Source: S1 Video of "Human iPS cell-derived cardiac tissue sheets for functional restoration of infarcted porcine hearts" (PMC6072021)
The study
The authors differentiate human iPS cells (line 201B6) together into cardiomyocytes, vascular endothelial cells and vascular mural cells, re-plate the mixture on 10-cm temperature-responsive dishes, and collect it as a sheet. They then test such sheets on infarcted pig hearts.

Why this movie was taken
It is part of the basic description of the sheets in culture, before any transplantation. A detached sheet was attached to a culture dish bottom, cultured for 2 days and loaded for 1 h with the calcium dye Fluo-8 (green, brighter when intracellular calcium rises). Single panel, fluorescence microscope, room temperature; the related figure gives ×100 magnification. The methods state one measurement every 64 ms, but whether each movie frame matches one measurement is not stated, and some frames are repeats. No clock or scale bar is seen in the first and last frames. The dye does not distinguish cell types, and no regions are labelled.

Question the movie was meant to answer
Does intracellular calcium change over time in the sheet, and if so, where and with what timing across the field?

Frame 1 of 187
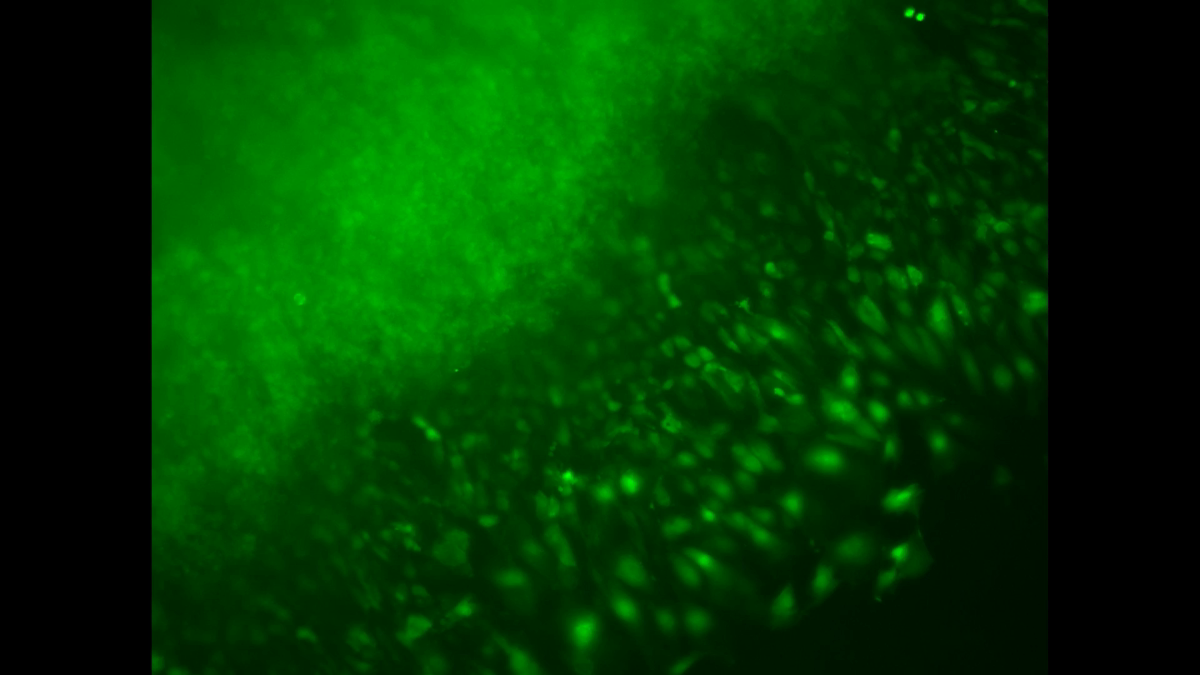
This is the margin of a cardiac tissue sheet made from human iPS cells, a mixture of cardiomyocytes, endothelial cells and mural cells. The dense, continuous glow is probably the sheet itself, with so many stacked cells that single outlines blur together. Beyond it, separate spindle-shaped and polygonal cells thin out toward bare dish; they have probably crawled off the sheet during the two days of attachment. Their spread shape would suit mural or other stromal cells, but Fluo-8 cannot identify them.

In cardiomyocytes generally, each action potential opens L-type calcium channels, and the entering calcium releases more from the sarcoplasmic reticulum through ryanodine receptors. Cytosolic calcium rises quickly, drives contraction, then falls as SERCA and the sodium-calcium exchanger clear it. Gap junctions pass the excitation on, so a coupled sheet should flash nearly together, while uncoupled or non-muscle cells should stay steady or change on their own schedule. The movie tests which of these happens where.

For now, the sheet is brighter than the thin zone bordering it, and the outlying cells differ widely in brightness. Thickness, dye loading and focus could explain both, so one frame cannot show whether the sheet is at rest or in mid-transient.

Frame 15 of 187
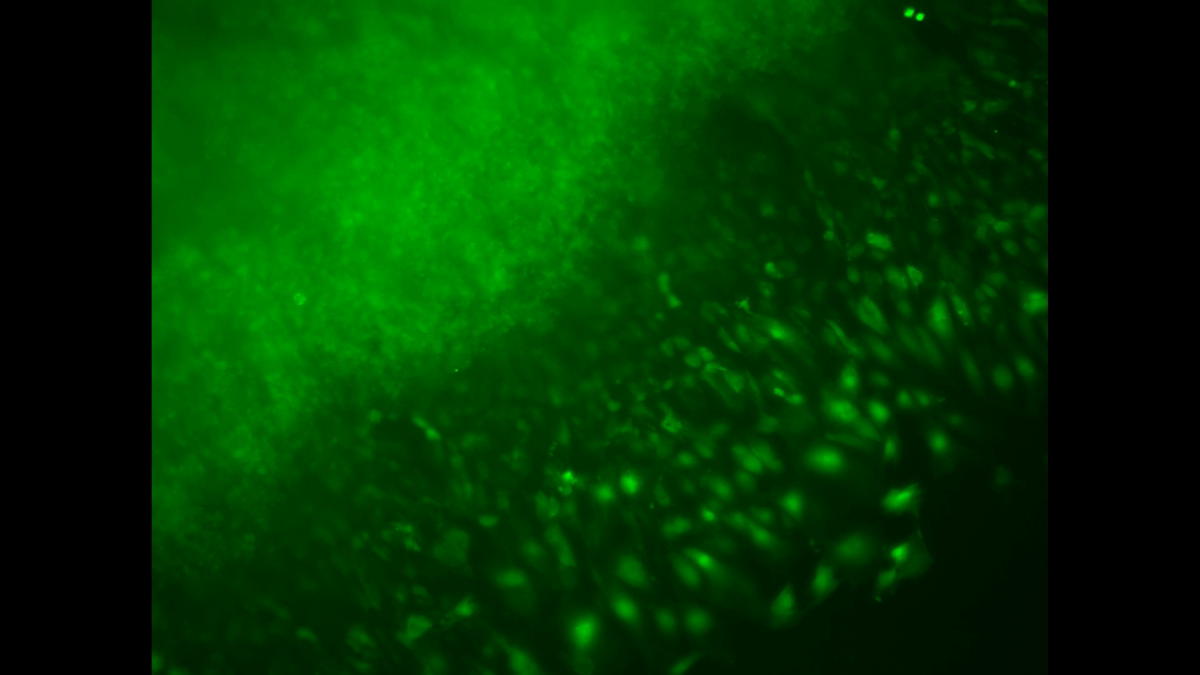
Calcium is probably falling back toward rest in the sheet and in the thin outgrowth beside it. Many of the smaller, closely packed cells between the sheet and the outermost cells dim slightly and progressively, with no sudden step. The dense sheet loses about as much light, but on its bright glow that is only a few percent and easily missed. Most large outlying cells hold nearly steady, and a few at the outer rim even brighten by one to three percent. Bleaching or a change in the lamp should dim outer cells as well, so this selective fade fits the tail of a calcium transient already under way when the movie began.

If so, these cells are clearing cytosolic calcium, in cardiomyocytes mainly through SERCA and the sodium-calcium exchanger. Clearance is generally slower than release, and slower still at room temperature. The steady cells may be non-muscle cells or quiet cardiomyocytes; Fluo-8 cannot tell which. A later rise in the same fading cells would confirm a transient.

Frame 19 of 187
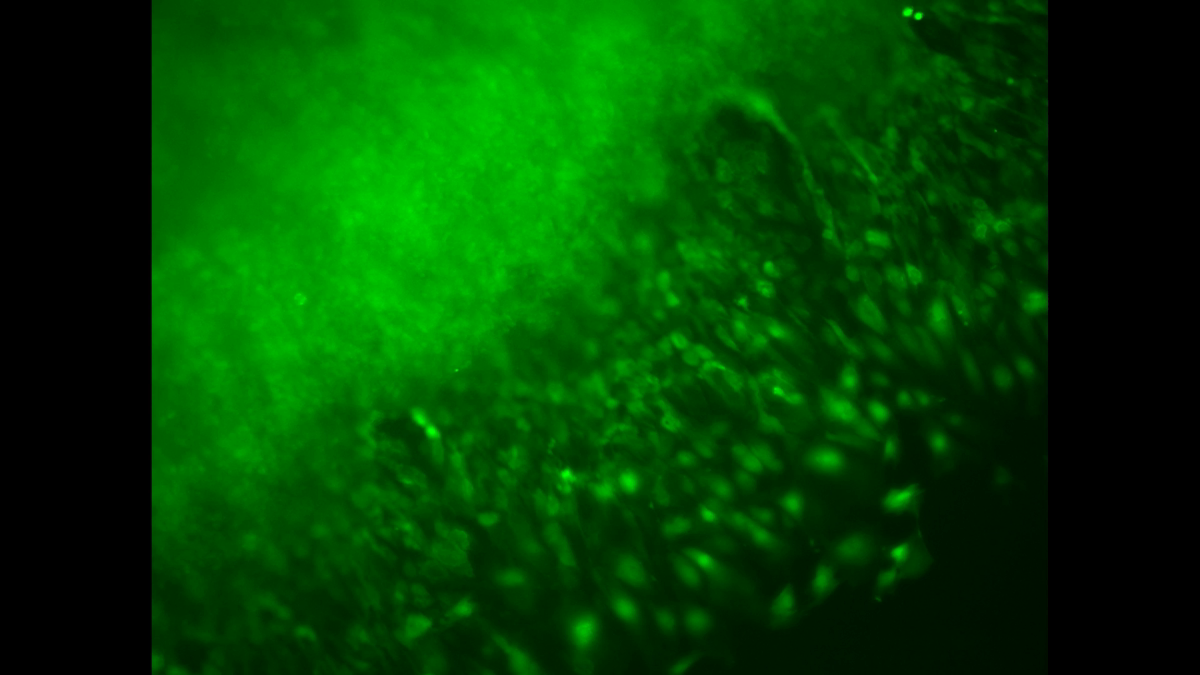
A calcium transient now fires through the sheet and the cells along its margin. After two quiet frames, Fluo-8 rises first around the curved strand at the sheet's edge, in the outgrowth just beyond it and in the part of the sheet beside it, while the sheet and margin farthest from the strand barely change. Two frames later the dense sheet and most of the small, packed cells beside it are bright, including those farther along the margin. The lead runs through the sheet as well as along the thin margin, so it suggests excitation crossing the tissue from the strand's side, probably through gap junctions; slower release in the far cells could also delay them.

The abrupt rise after the slow fade fits cardiomyocyte calcium entry followed by ryanodine-receptor release, and supports the earlier reading of a transient's tail. By the last frame inner margin cells have moved slightly toward the sheet, so shortening has begun.

Many large outermost cells barely change, which argues against a lamp change. They are probably non-muscle or uncoupled cells, while the responding inner outgrowth probably contains cardiomyocytes and so is not purely stromal.

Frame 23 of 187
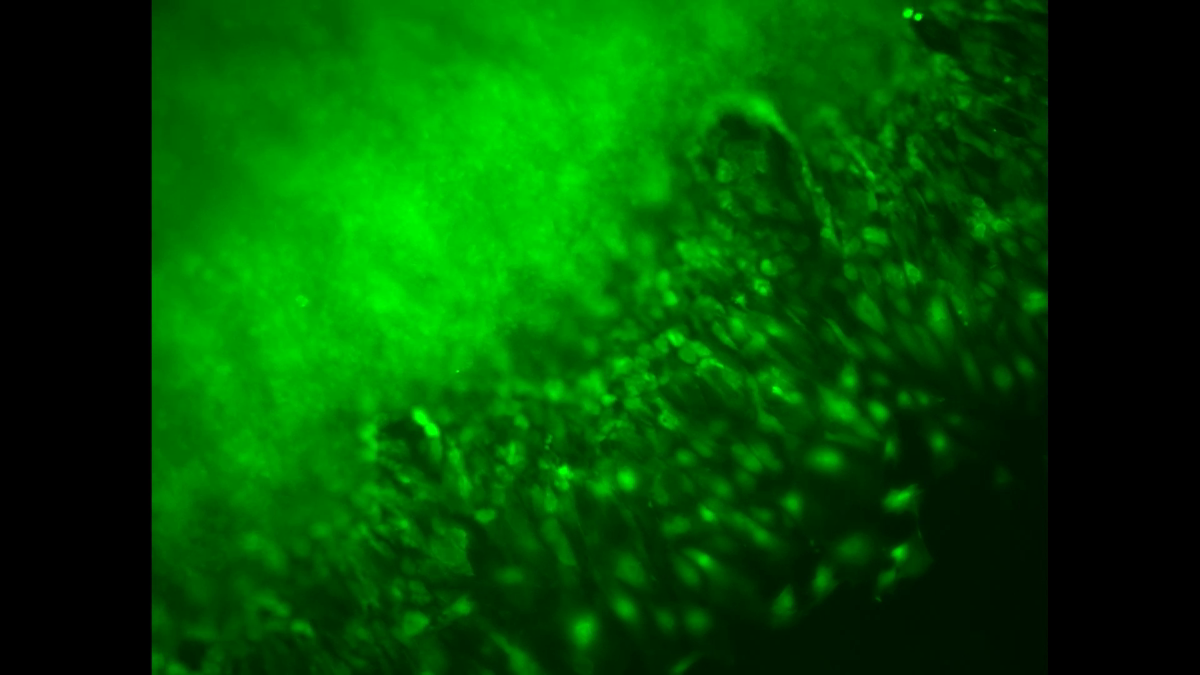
The calcium transient is still rising, so the previous frame lay in its upstroke rather than at its peak. Fluo-8 brightens further across the dense sheet and in the small packed cells at its margin, including those farther along that responded late. The broad, shared increase fits excitation having already reached the whole responding field, with cardiomyocytes still releasing calcium faster than they clear it. In iPS-derived cardiomyocytes generally, sparse T-tubules make calcium release slow to reach the cell interior, and room temperature slows it more. Cells firing at slightly different times in a thick sheet would also stretch the summed rise.

The tissue is contracting: inner margin cells along both stretches of margin are drawn clearly toward the sheet, the curved strand at the edge changes shape and the sheet's fine grain blurs. Part of the local brightness change could then come from movement or focus. The outermost cells stay in place and almost steady, so they still appear not to take part in this transient.

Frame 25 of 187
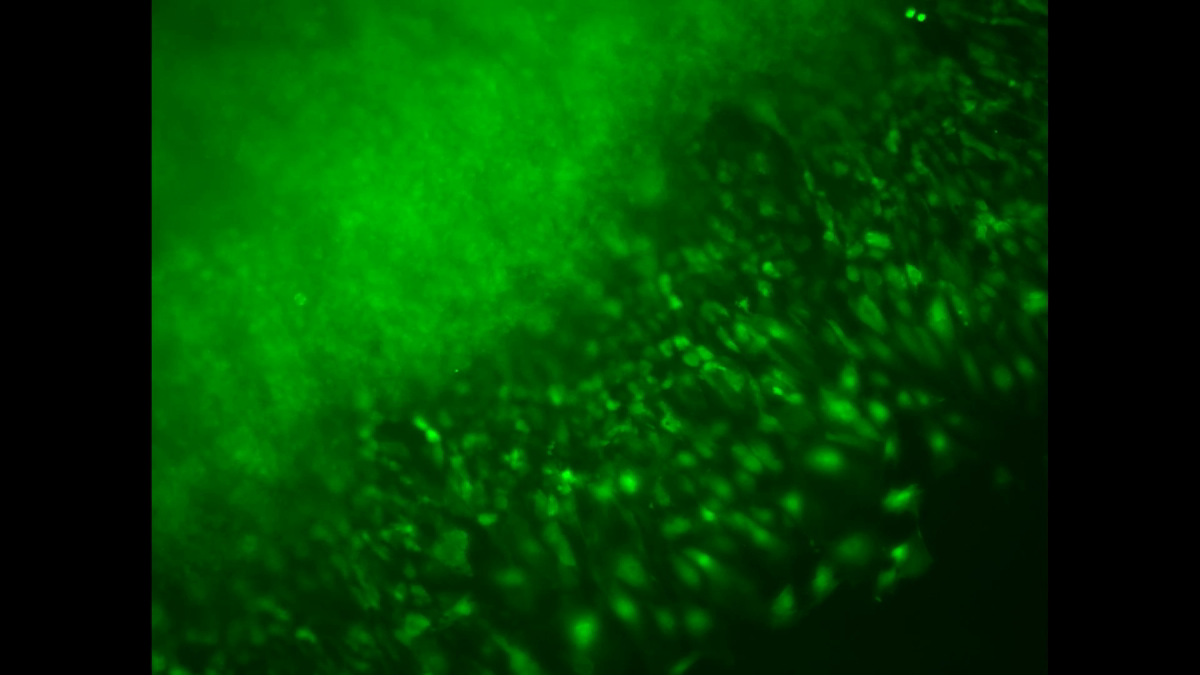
The cardiomyocytes are now well into calcium removal, but the movie probably skips the peak and early fall. In one step Fluo-8 drops through the dense sheet, the curved strand and the small margin cells to a fraction of the previous rise, and margin cells that were drawn toward the sheet reappear near their resting places, some slightly beyond them. Every earlier change in this beat took several steps, so so much calcium clearance and mechanical relaxation at once is more plausibly missing images than biology. How fast calcium fell, and which region fell first, cannot be read here.

What remains is still above the level before the upstroke, as expected while SERCA and the sodium-calcium exchanger keep lowering calcium. The strand keeps less of its rise than the sheet or the small margin cells, so it may clear calcium sooner, though focus could contribute.

The return of the margin cells shows that the tissue has largely relaxed after contraction. The large outermost cells stay nearly steady in Fluo-8 signal, arguing against lamp dimming and strengthening the view that they are uncoupled or non-muscle cells.

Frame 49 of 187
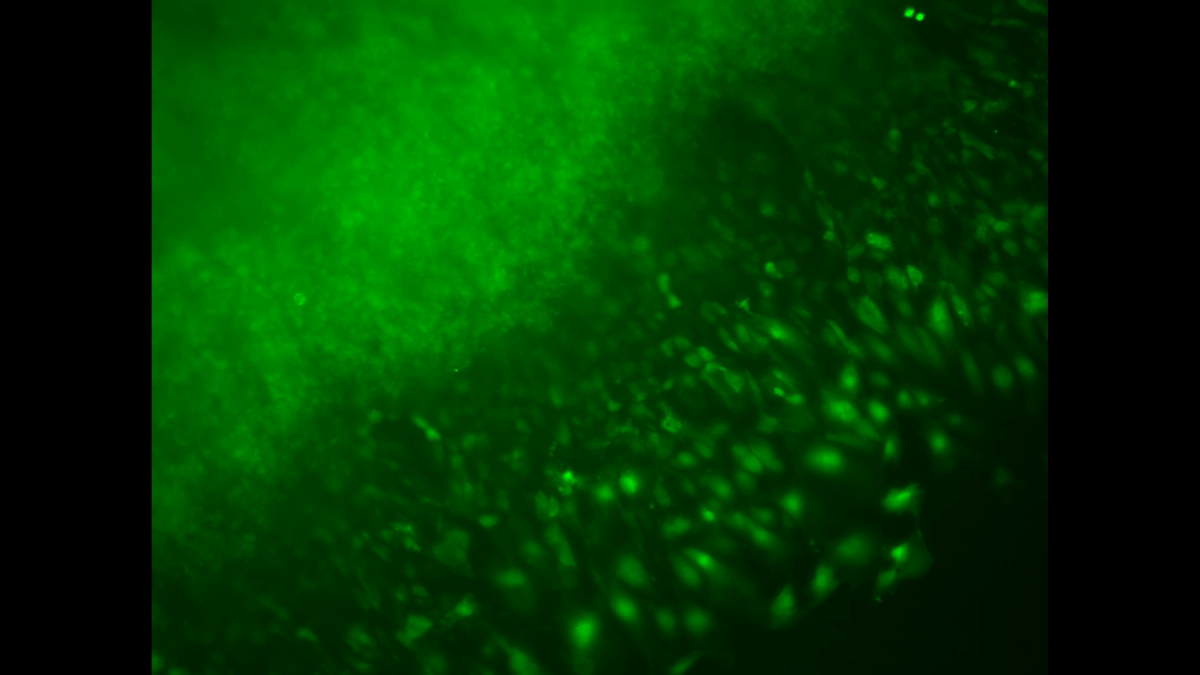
Cardiomyocytes across the sheet and its margin are returning to diastole, lowering cytosolic calcium so the myofilaments can relax and, through SERCA, refilling the sarcoplasmic reticulum for the next release. The small packed cells at the margin dim throughout the interval, most clearly at first and then more gradually, until many almost merge with the background. No new rise interrupts the decline. This shared, long decay after a much shorter upstroke is typical of a cardiac transient, and it reproduces the slow fade seen at the start, strengthening the reading of that fade as the tail of an earlier beat.

The dense sheet loses less of its glow, probably because many stacked, dye-loaded cells give a high resting signal; its remaining brightness need not mean high calcium. Its fine grain sharpens again, which fits tissue settling back into focus as it relaxes. The large outermost cells stay bright and nearly steady, so bleaching or lamp drift cannot explain the selective fall. They have now stayed out of a nearly complete cycle.

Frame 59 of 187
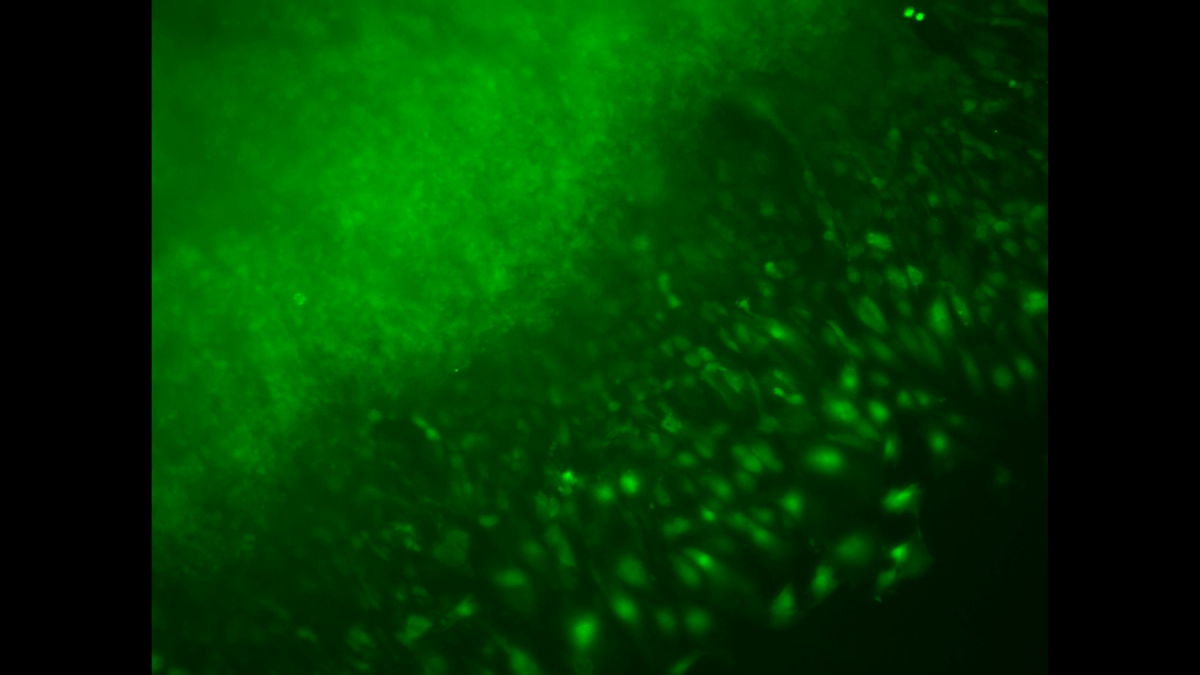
The tissue is starting a second beat. Through most of the interval the cardiomyocytes rest in diastole, with Fluo-8 nearly flat across sheet and margin. Then, in the last frame, calcium rises along the curved strand at the sheet's edge, in the outgrowth just beyond it and more faintly in the sheet beside the strand, while the rest of the sheet and the farthest margin are still at resting level.

The same side rose first in the previous beat, so its early activation is repeatable. Excitation may start near the strand or enter there from outside the field. Better visibility of thin tissue is a weak alternative, because within the dense sheet itself the part nearest the strand has begun to rise and the far part has not, and cells have hardly moved yet. The upstrokes are about 42 frames apart in the movie, but with images probably missing after the first, the true gap is longer.

No pacing is described, so the beat is probably spontaneous: iPS-derived cardiomyocytes generally have weak IK1, and funny current and sarcoplasmic calcium release can help depolarise them to threshold. The large outermost cells remain steady.

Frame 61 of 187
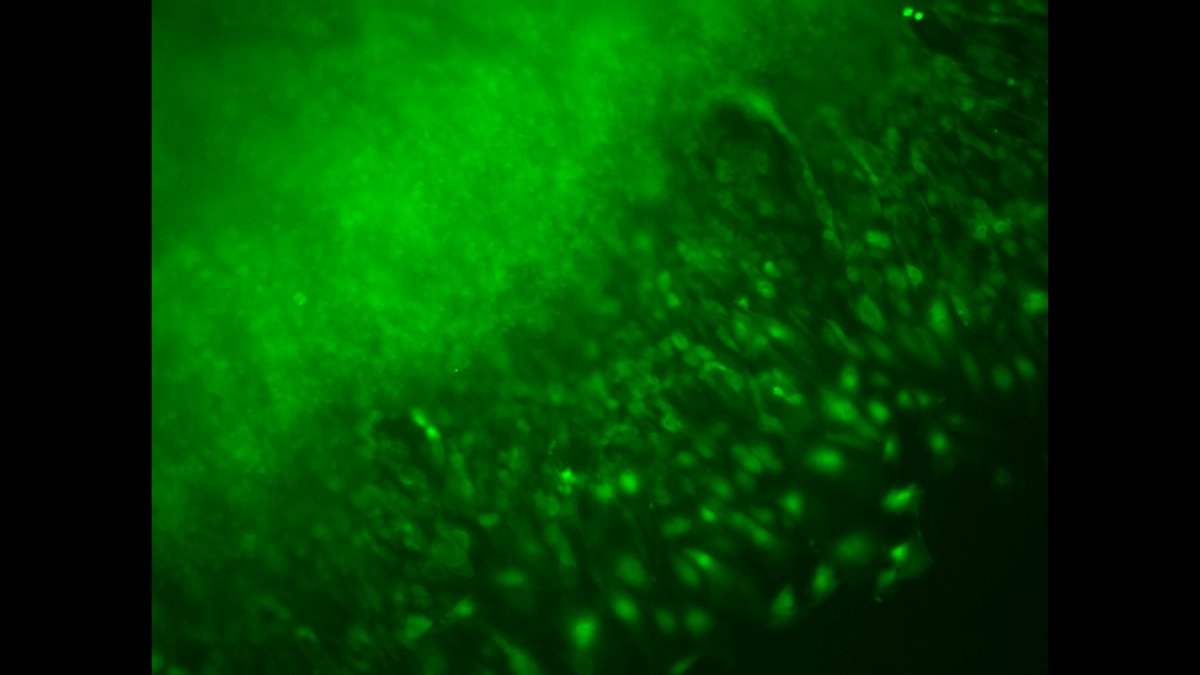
The second beat has now recruited the whole responding tissue. In a single step after one unchanged frame (probably a repeat), Fluo-8 brightens across the dense sheet and in the small packed cells all along its margin, including the distant stretch that lagged in the first beat. Many cells that had faded into the background reappear. The same population firing again, nearly together, is what gap-junction coupling predicts; independently beating cells would drift apart.

The far side of sheet and margin has still risen least, so the strand's side leads by a fraction of one recorded step. In other iPS-derived cardiomyocyte monolayers, excitation travels at about 10 cm per second (PMC7844414), so it could cross a field this small well within one step if each image is one 64-ms measurement. The movie therefore shows a graded order of activation, but samples it too coarsely to give a conduction speed.

Inner margin cells begin to move toward the sheet, so shortening starts as calcium is still climbing. The large outermost cells again barely change, so they have stayed out of two upstrokes, probably because they are non-muscle or uncoupled.

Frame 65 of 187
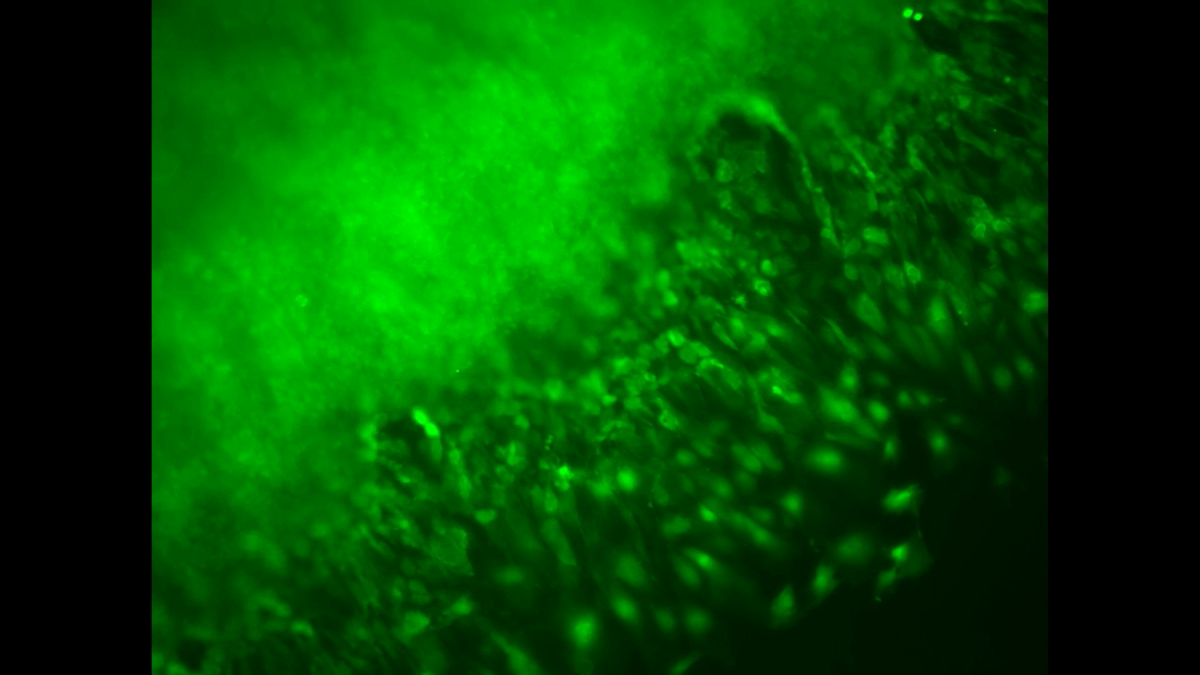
The second calcium transient is still climbing, and the cardiomyocytes are probably now contracting. Fluo-8 signal rises step by step through the dense sheet and the small packed cells along its whole margin, including the far stretch. No further region joins in, so this is deeper filling of cells already recruited: release and entry still outpace clearance. The first beat showed the same prolonged climb, so it is a repeatable property of this tissue.

Calcium binding to troponin C lets myosin engage actin, and the tissue moves accordingly. Several inner margin cells shift slightly toward the sheet, the reverse of the shift seen as calcium fell in the first beat, while the sheet's fine grain blurs and the curved strand changes shape. The shortening sheet probably pulls on its attached border, so these cells may be carried passively. Movement and focus could add to local brightness changes, but not easily to such a broad rise.

The large outermost cells neither brighten nor shift appreciably, so they remain outside both the calcium signal and most of the pull.

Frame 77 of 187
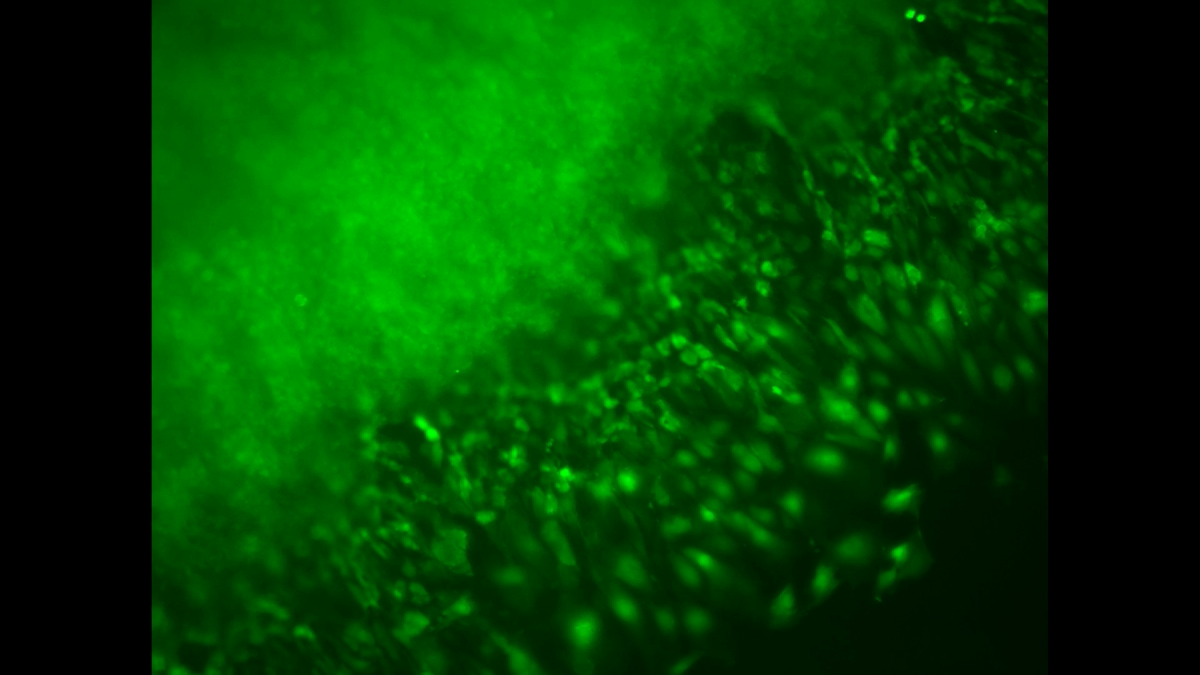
The second transient has peaked, and the cardiomyocytes are now clearing calcium faster than they release it. Fluo-8 in the dense sheet reaches its maximum just after the previous note, then declines stepwise. The small packed margin cells hold their brightness about one recorded step longer before they follow, perhaps because they were recruited later or clear calcium more slowly.

Mechanical recoil lags this decline at first. Inner margin cells are still being drawn toward the sheet as its calcium starts to fall, then turn and move back outward step by step, covering about half of their return by the last frame, while the curved strand dims and changes shape progressively. In cardiac muscle generally, tension outlasts the calcium peak because calcium must leave troponin C and cross-bridges must detach. Movement through focus may add to the strand's dimming.

Here the fall takes many frames, which supports reading the first beat's single large drop as missing images rather than unusually fast clearance. The large outermost cells remain steady.

